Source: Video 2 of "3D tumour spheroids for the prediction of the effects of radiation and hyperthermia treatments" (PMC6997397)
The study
The authors grow spheroids from human cancer cell lines (HCT116 colorectal carcinoma and CAL27 squamous cell carcinoma), treat them once with radiation, heat at 47 °C, or both, and follow them for up to 21 days.

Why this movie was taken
It is the time-lapse example of a spheroid given radiation alone, 96 h after seeding. The caption gives no cell line or dose; it is probably HCT116 seeded at 4000 cells (about 550 µm across at treatment), and 10 Gy is likely but unconfirmed. The spheroid sits in a round-bottomed, ultra-low attachment well. Single panel: phase contrast (grey) overlaid with propidium iodide fluorescence (orange-red), which marks dead cells; material away from the central focal plane may show no fluorescence. Images were taken every 4 h; the printed clock runs from 0d 0h 0m to 20d 23h 59m after treatment. Scale bar 1.00 mm; field 4.34 x 3.25 mm.

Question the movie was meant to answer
How do the spheroid's size, structure and surroundings, and the amount and location of dead-cell staining, change over time after irradiation, if at all?

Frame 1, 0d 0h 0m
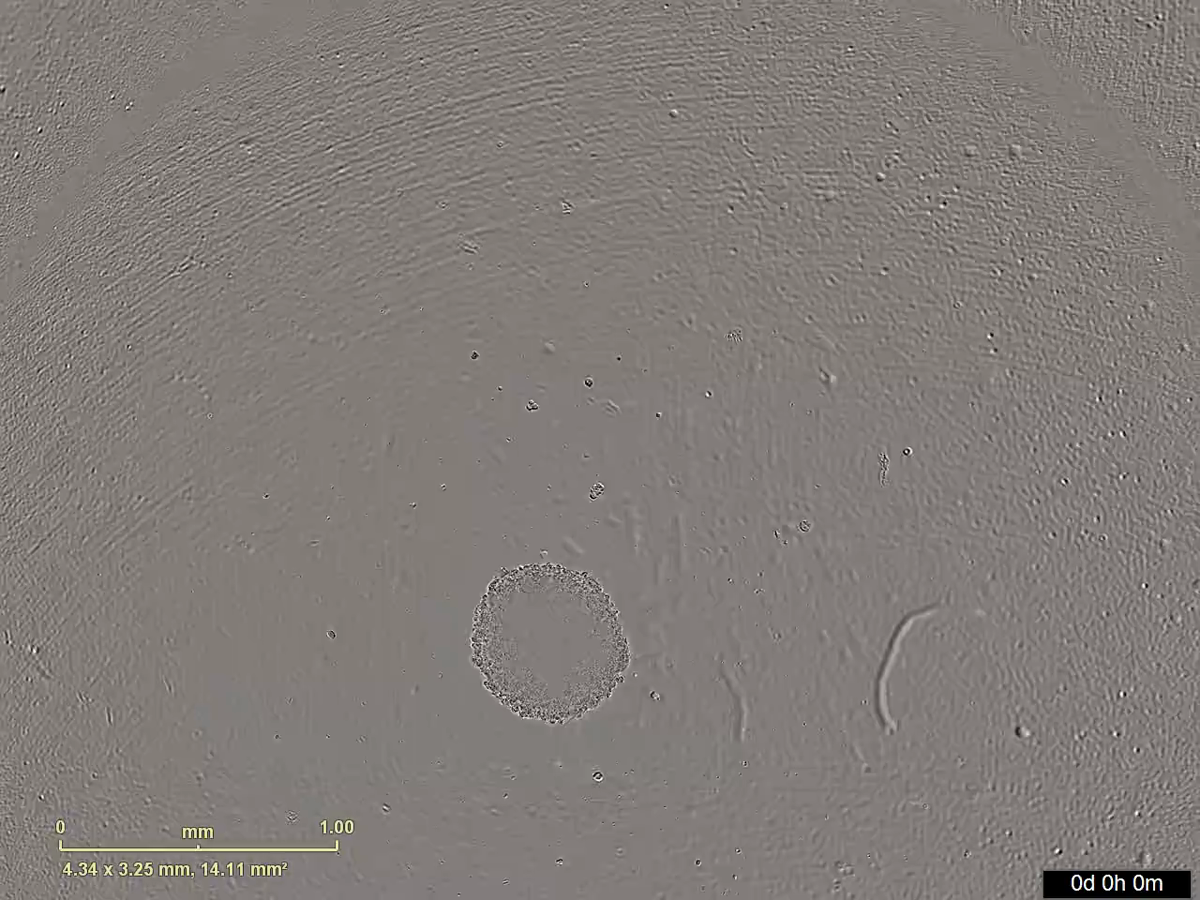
The carcinoma cells have built a compact, nearly round spheroid about 0.55–0.6 mm across, the probable result of four days of aggregation and division in a well they cannot grip, so they hold to one another instead. In spheroids this size, oxygen and nutrients enter only from the surface: outer cells generally proliferate, while deeper cells become quiescent, hypoxic and eventually may die. That gradient matters here, because radiation's DNA breaks kill mostly when cells later attempt division, and hypoxic cells are usually more resistant. The experiment asks whether the irradiated cells die, when and where, and whether survivors can regrow the mass.

At the clock's zero the spheroid is structurally intact. Rounded cells make a slightly bumpy but continuous rim, and only scattered single cells or small clumps lie in the surrounding medium, probably cells that never joined or debris, so there is no shed halo. The blank centre is not evidence of a cavity; thick tissue gives little phase detail there. No propidium iodide signal is evident, so few cells in focus have lost membrane integrity, though a dead core out of focus or poorly reached by dye cannot be excluded. Radiation damage may already be present, but it has not yet become visible death.

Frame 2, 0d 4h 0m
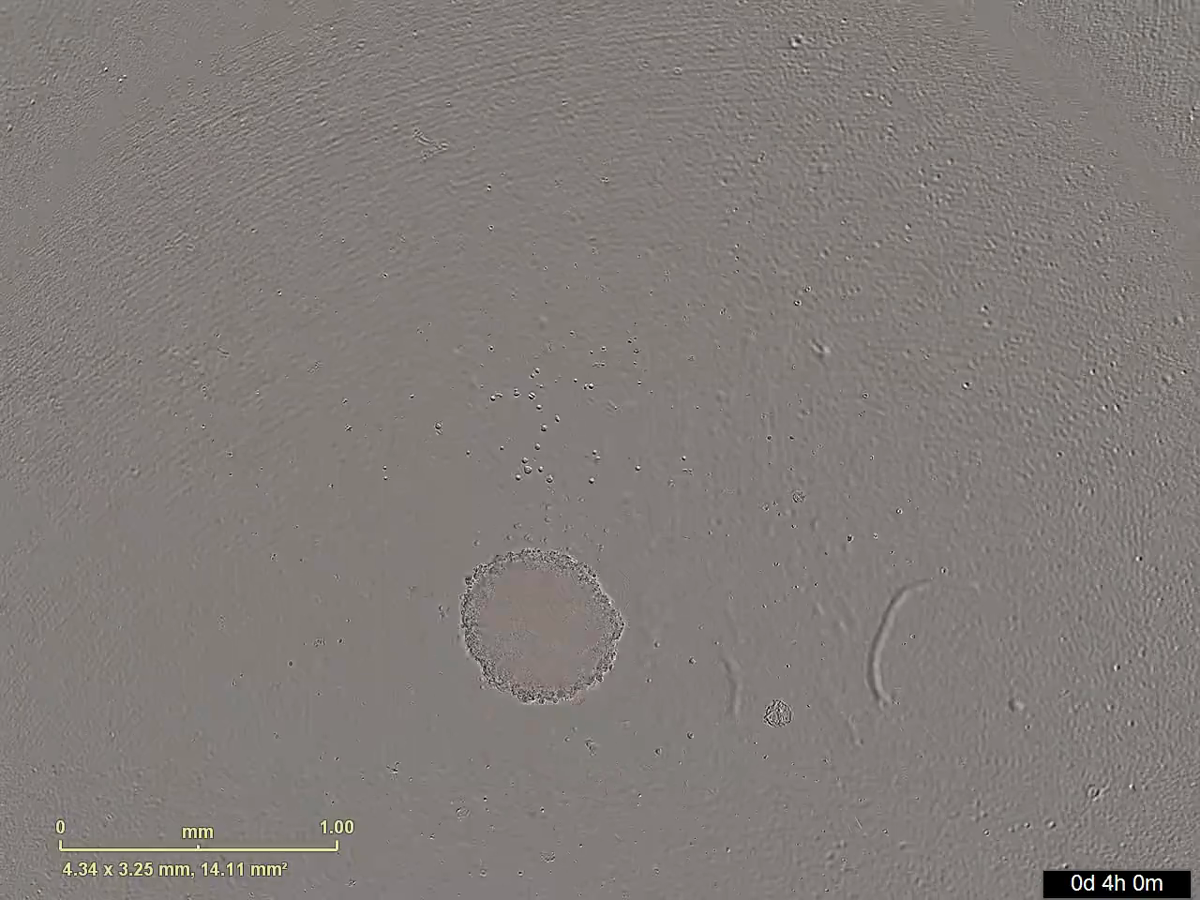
The spheroid now carries weak propidium iodide signal across its interior, while most of its rim remains unstained, so some deeper cells have probably lost membrane integrity. Four hours is early for radiation death that depends on failed division. More likely, the dye is reaching cells already dying in the poorly supplied core, which would make the unstained start partly a matter of dye access. Early apoptosis could contribute, and the blurred, faint signal cannot separate these or map a necrotic core precisely.

The mass itself holds together: it is still about 0.55–0.6 mm across with a continuous rim, apart from a small bulge on one side, so there is neither measurable growth nor collapse. More loose round cells now lie to one side of it, and a clump about 0.1 mm wide has appeared nearby. That clump is too large to have grown in four hours, so it probably drifted or settled into view. The loose cells may also have settled, though some shedding is possible; most show no evident dye.

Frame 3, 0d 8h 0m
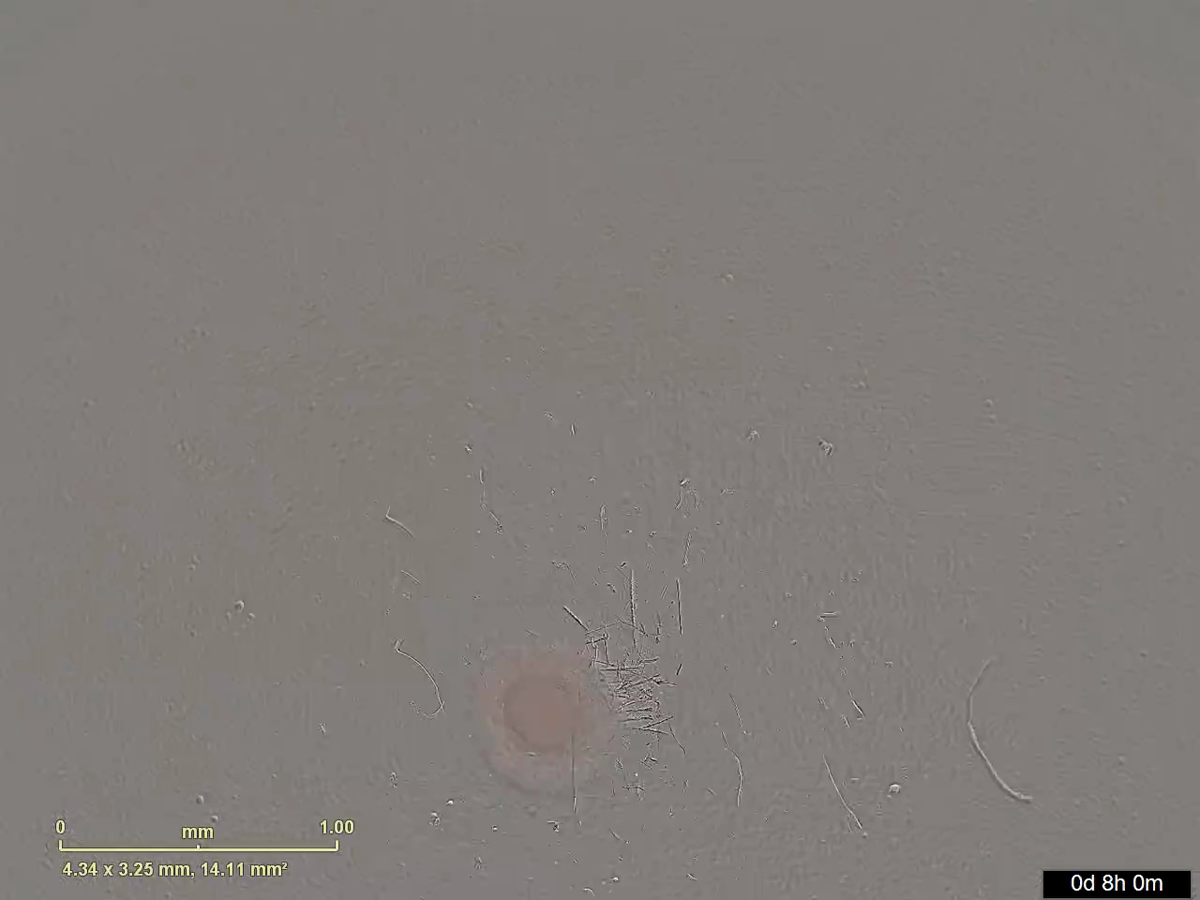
The spheroid probably remains one compact mass, but this time point cannot show its true edge. Its cellular rim and the loose round cells have vanished together while different straight and curved lines have sharpened, so the focal plane most likely shifted; this is not evidence that the outer cells dissolved. The propidium iodide signal is broader and somewhat stronger, with a denser centre about 0.3 mm across inside a paler zone about 0.5 mm wide. That fits dead cells concentrated in the poorly supplied core, with dye still penetrating, but blur could produce the paler zone, so spread of death into the rim is unproven.

The rigid, crossing needles beside the spheroid, some about 0.2 mm long, are much too long and straight for carcinoma cell protrusions. They are probably scratches, fibres or crystals. The spheroid has not migrated: faint marks on the well appear to shift with it by about the same 0.3 mm, so the imaged field most likely moved. Neither growth nor radiation-driven shrinkage can be judged here.

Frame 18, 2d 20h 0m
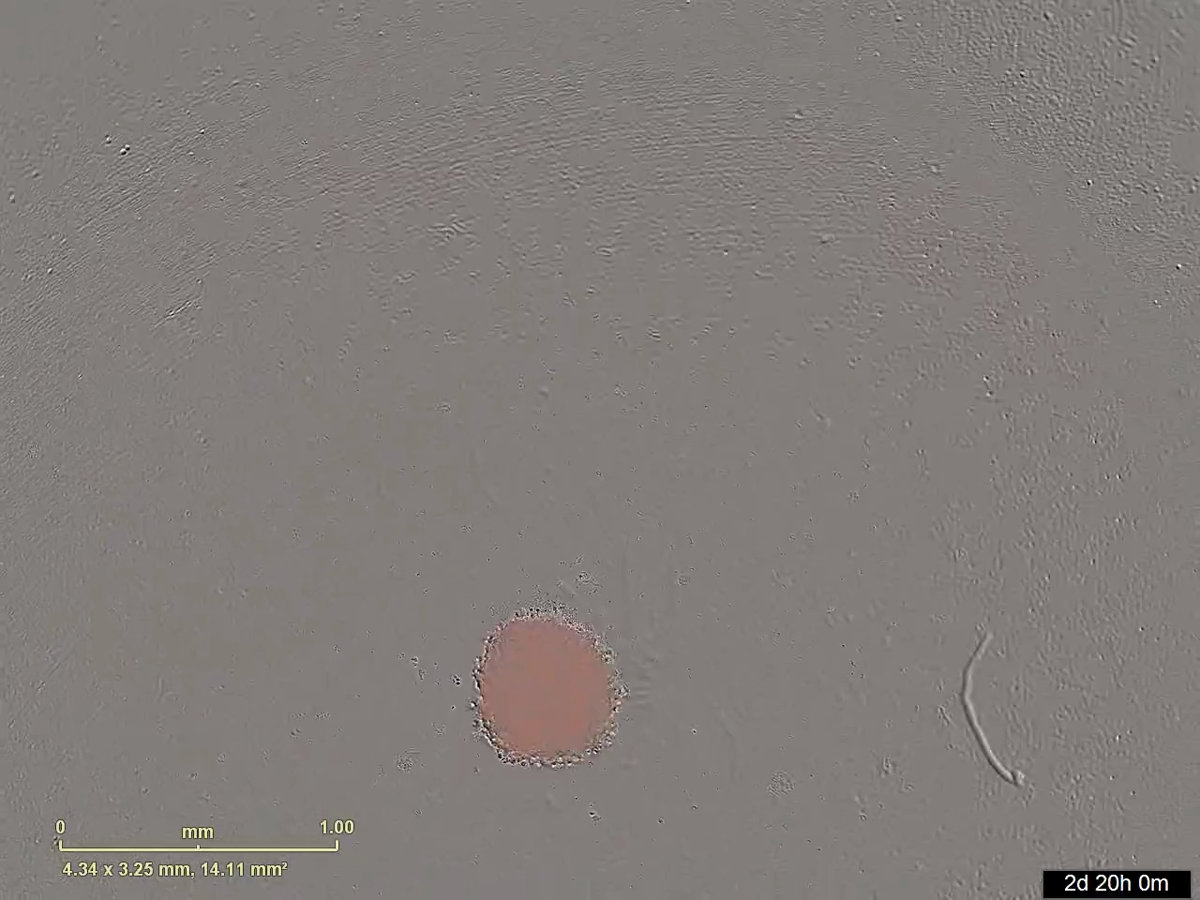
The spheroid has stopped gaining size and is accumulating dye-stained cells. It remains one mass, about 0.53 mm across against about 0.57 mm at 16 h, so it is stable or slightly smaller. Propidium iodide signal strengthens gradually and spreads from a faint, central zone almost to the rim, so more cells have probably lost membrane integrity, though continued dye penetration may contribute. Because signal from different depths overlaps, the even disc does not mean every interior cell is dead.

The stall fits radiation: damaged cells typically arrest, then die over days as divisions fail. The staining alone does not. In a companion movie of this study, a spheroid that goes on growing, probably the untreated one, also fills with dye over these days and more brightly, so a poorly supplied core and slow dye entry could account for much of the rise here. The outer cells remain largely unstained but have loosened into a ragged fringe, with granular material collecting on one side, suggesting weakened adhesion and early shedding.

The intact rim's return at focus confirms that its disappearance at 8 h was optical.

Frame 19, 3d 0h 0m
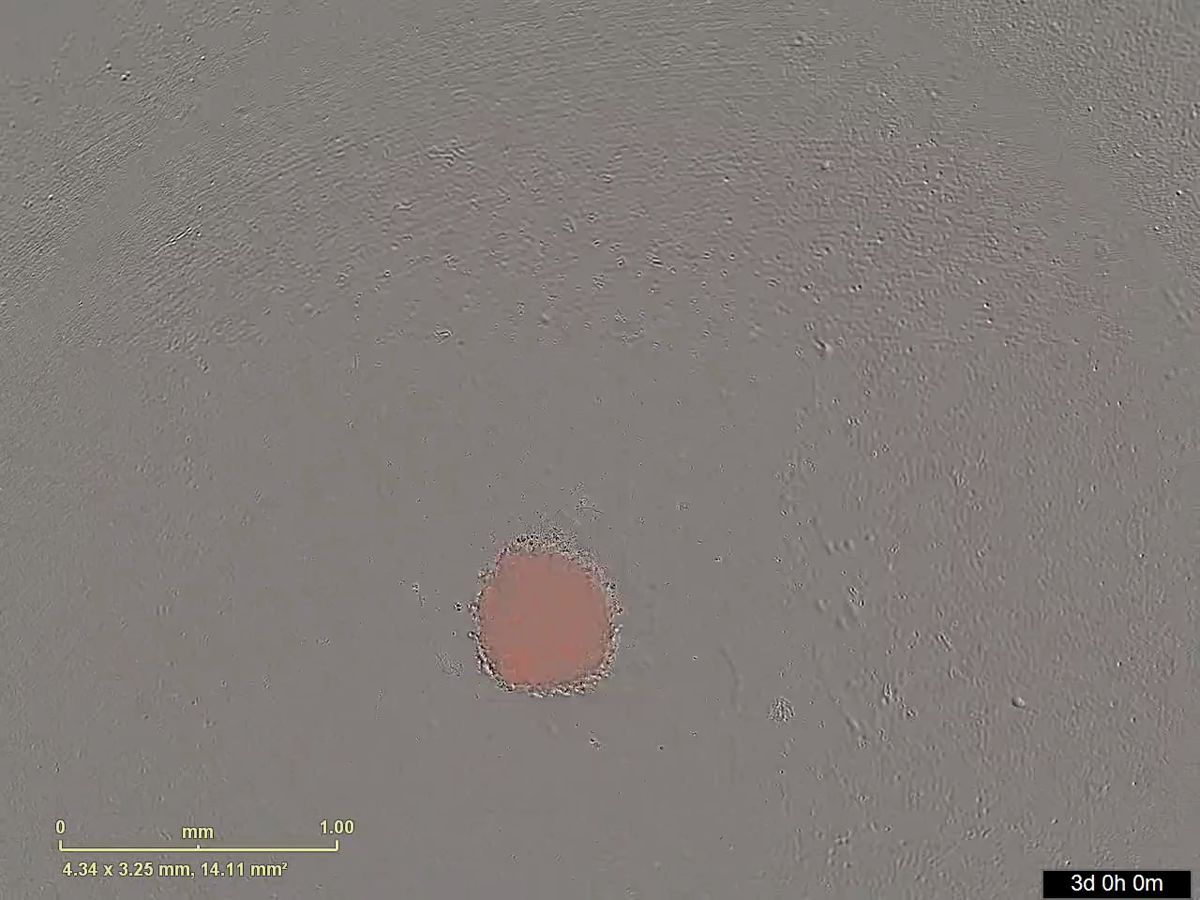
The spheroid is still one cohesive mass about 0.53–0.55 mm across, so these four hours bring neither regrowth nor measurable shrinkage. Loss appears concentrated at its surface: the granular, mostly unstained fringe has become a little thicker on the side where material was already collecting, while the opposite edge stays tighter. Outer cells are probably rounding, fragmenting or losing contacts as radiation damage takes effect, though settling debris could add to the layer. Lack of evident dye does not prove the fringe is alive, since early apoptotic cells exclude propidium iodide and out-of-plane material may show none.

Propidium iodide still fills the interior but is now patchier, strongest on the tighter side. That could reflect uneven death or dye access, but the change is too small to claim a new wave of killing.

The spheroid and most nearby debris shifted together by about 0.27 mm, which indicates a moved field, not migration. One loose clump separately drifted toward the spheroid.

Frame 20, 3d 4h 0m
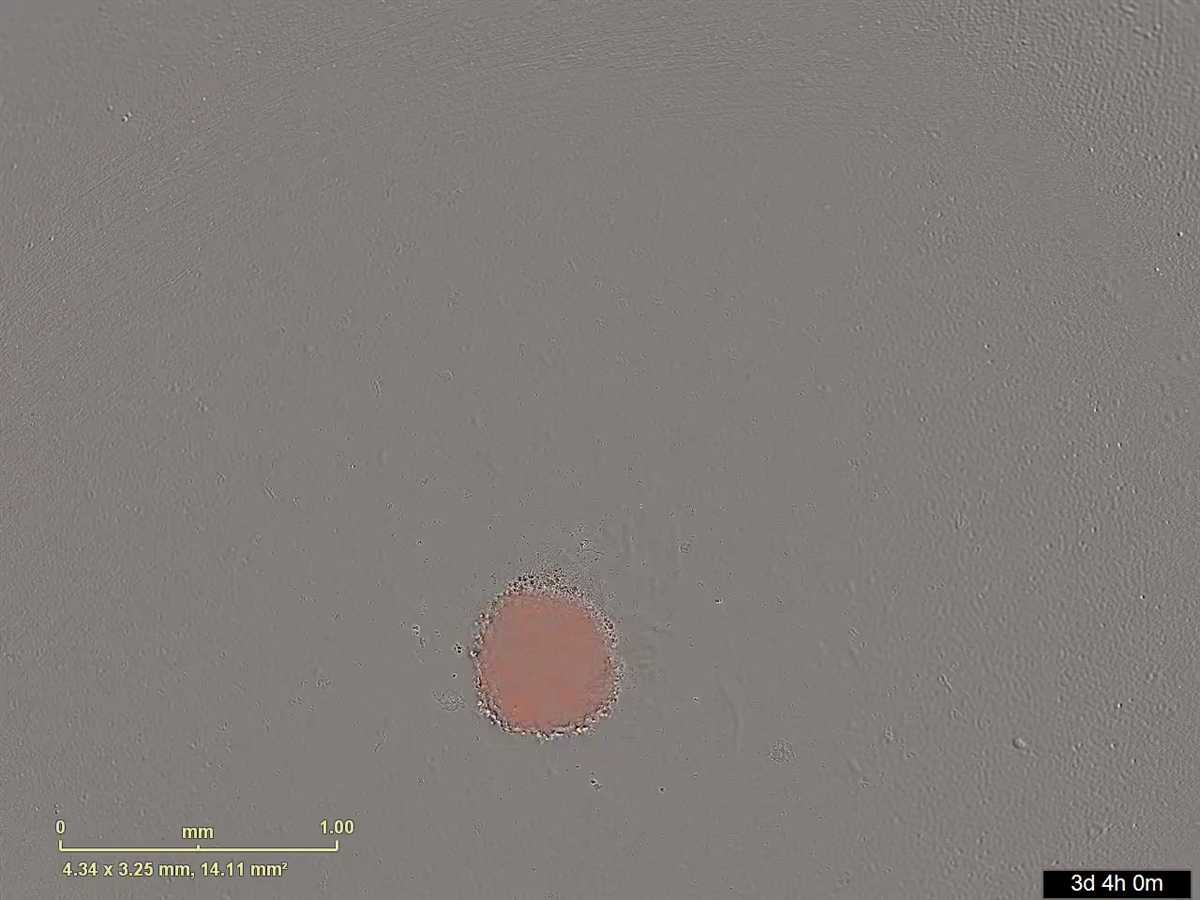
The spheroid remains in the same state: arrested or only balancing loss, with no visible regrowth. It is still one mass about 0.53–0.55 mm across, so any cell loss over these four hours is too small to reduce its size measurably.

Its surface is still loosening unevenly. Dark, rounded cells and fine granules remain concentrated on the same side, and the granules stand out slightly more as a loose spray reaching roughly 0.15 mm from the rim. That fits outer cells detaching and probably fragmenting as they die, but a focus change, suggested by the fainter background and distant clump, could also make the granules clearer.

Propidium iodide still fills the interior and is slightly more even than at 3d 0h, because the rest of the interior has brightened a little. The stronger patch on the tighter side is still there and undiminished, so it was not a one-frame fluctuation. It may hold more ruptured cells or simply take up dye more easily. Spheroid and surrounding debris shifted together by about 0.15 mm, again a moved field.

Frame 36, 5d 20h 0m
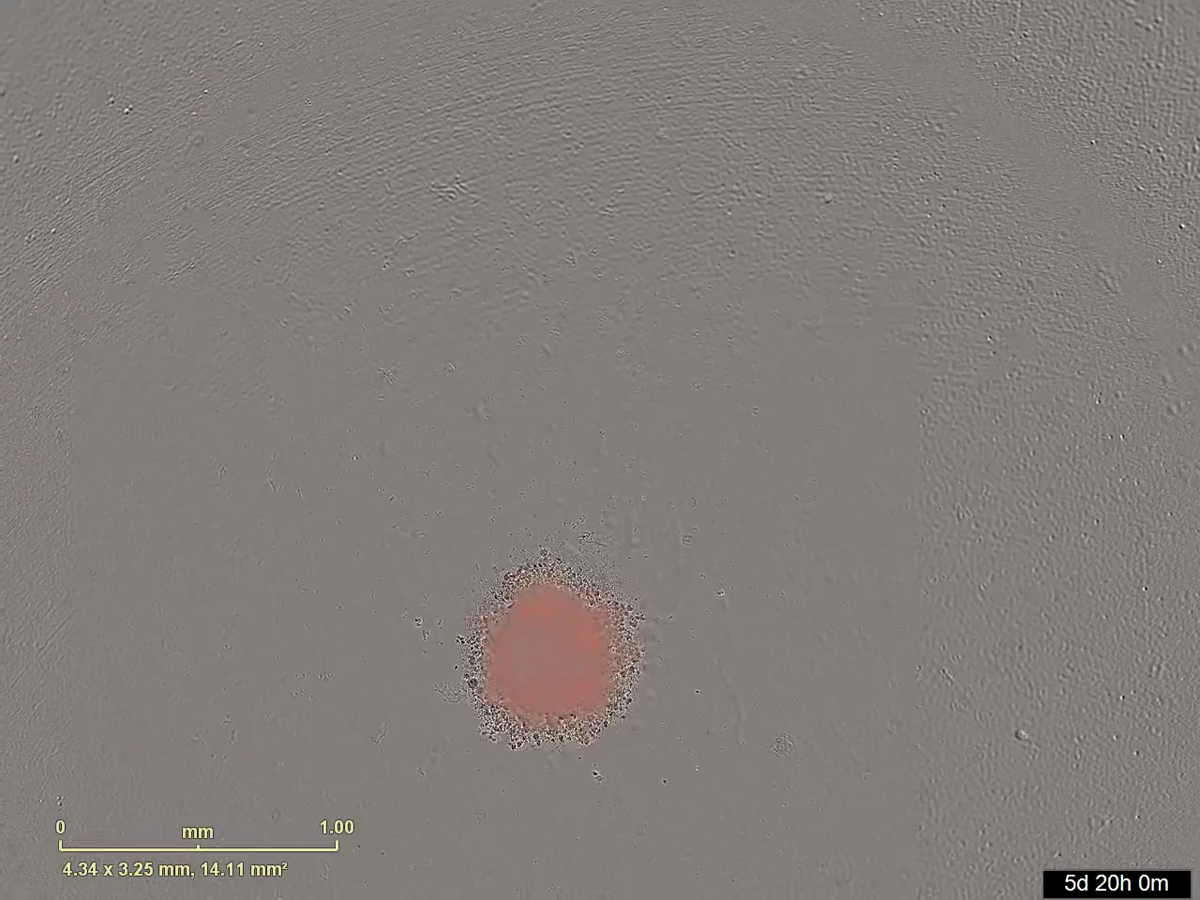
The spheroid is now coming apart at its surface, with outer cells losing contact all the way round. Over these 2.7 days its once tight edge gives way to a loose halo about 0.1 mm thick. The loosening advances gradually from the side that frayed first and reaches the tighter side last. Overall width rises from about 0.53 to 0.63–0.65 mm, but this is not clear regrowth, because the added material is separate round cells and granules. The halo persists through focus changes while nearby debris stays put, which strengthens the case that it is shed from the spheroid.

Propidium iodide signal rises by roughly a third, and the stained zone widens slightly as dye appears in the inner halo, so some shed cells have ruptured; unstained ones could be viable, early apoptotic or out of plane. With stained cells overlapping its edge, the compact mass cannot be sized on its own, and its more angular look is not proof of shrinkage. Radiation-damaged cells are probably dying after failed divisions and losing adhesion; in other work, irradiated spheroids regularly shed dead cells (PMC12056507). The paler centre does not show recovery; degraded DNA, dye access or optics could explain it.

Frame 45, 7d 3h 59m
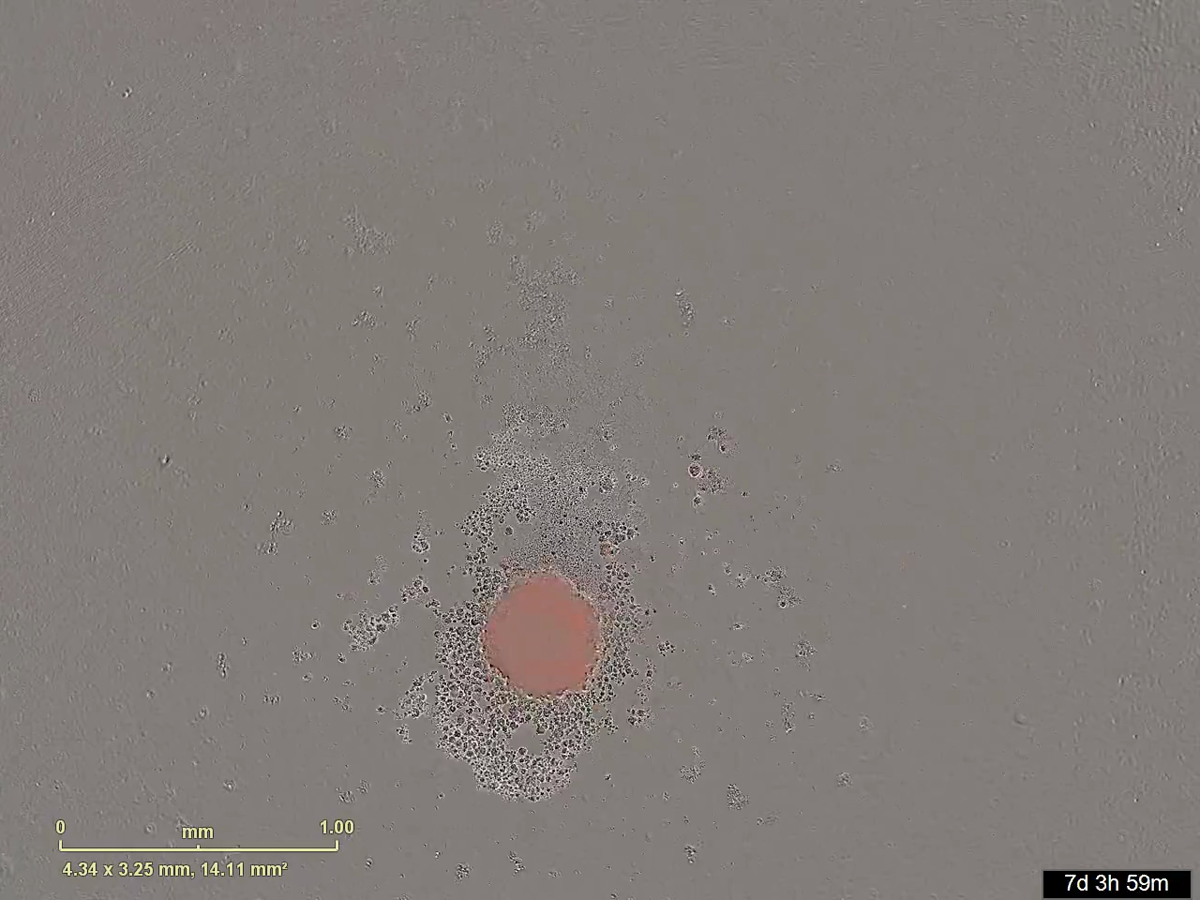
The spheroid has lost its weakly attached outer cells, leaving a rounder, cohesive core about 0.41–0.45 mm across. For a full day the halo barely changed; then, within one imaging interval, it vanished from around the core and clumps lay scattered across the well. Four hours later, round cells and fine granules pooled around the core again in a lopsided layer roughly 1.4 mm long. Death and failing adhesion over days probably prepared this release, but fluid shear from a medium change or plate handling, hinted at by two images only 19 minutes apart in an otherwise regular clock, probably triggered it. Settling down the curved well explains the quick return better than migration or regrowth.

The core still holds together, so its cell contacts or matrix resist forces that stripped the halo. Total propidium iodide signal drops by about a third while the core stays almost as bright, so much of the earlier staining lay in the halo. The narrower stained zone therefore reflects removal of loose cells more than shrinkage of the core. Dye now marks only some shed cells and clumps, so survivors remain possible there or in the core.

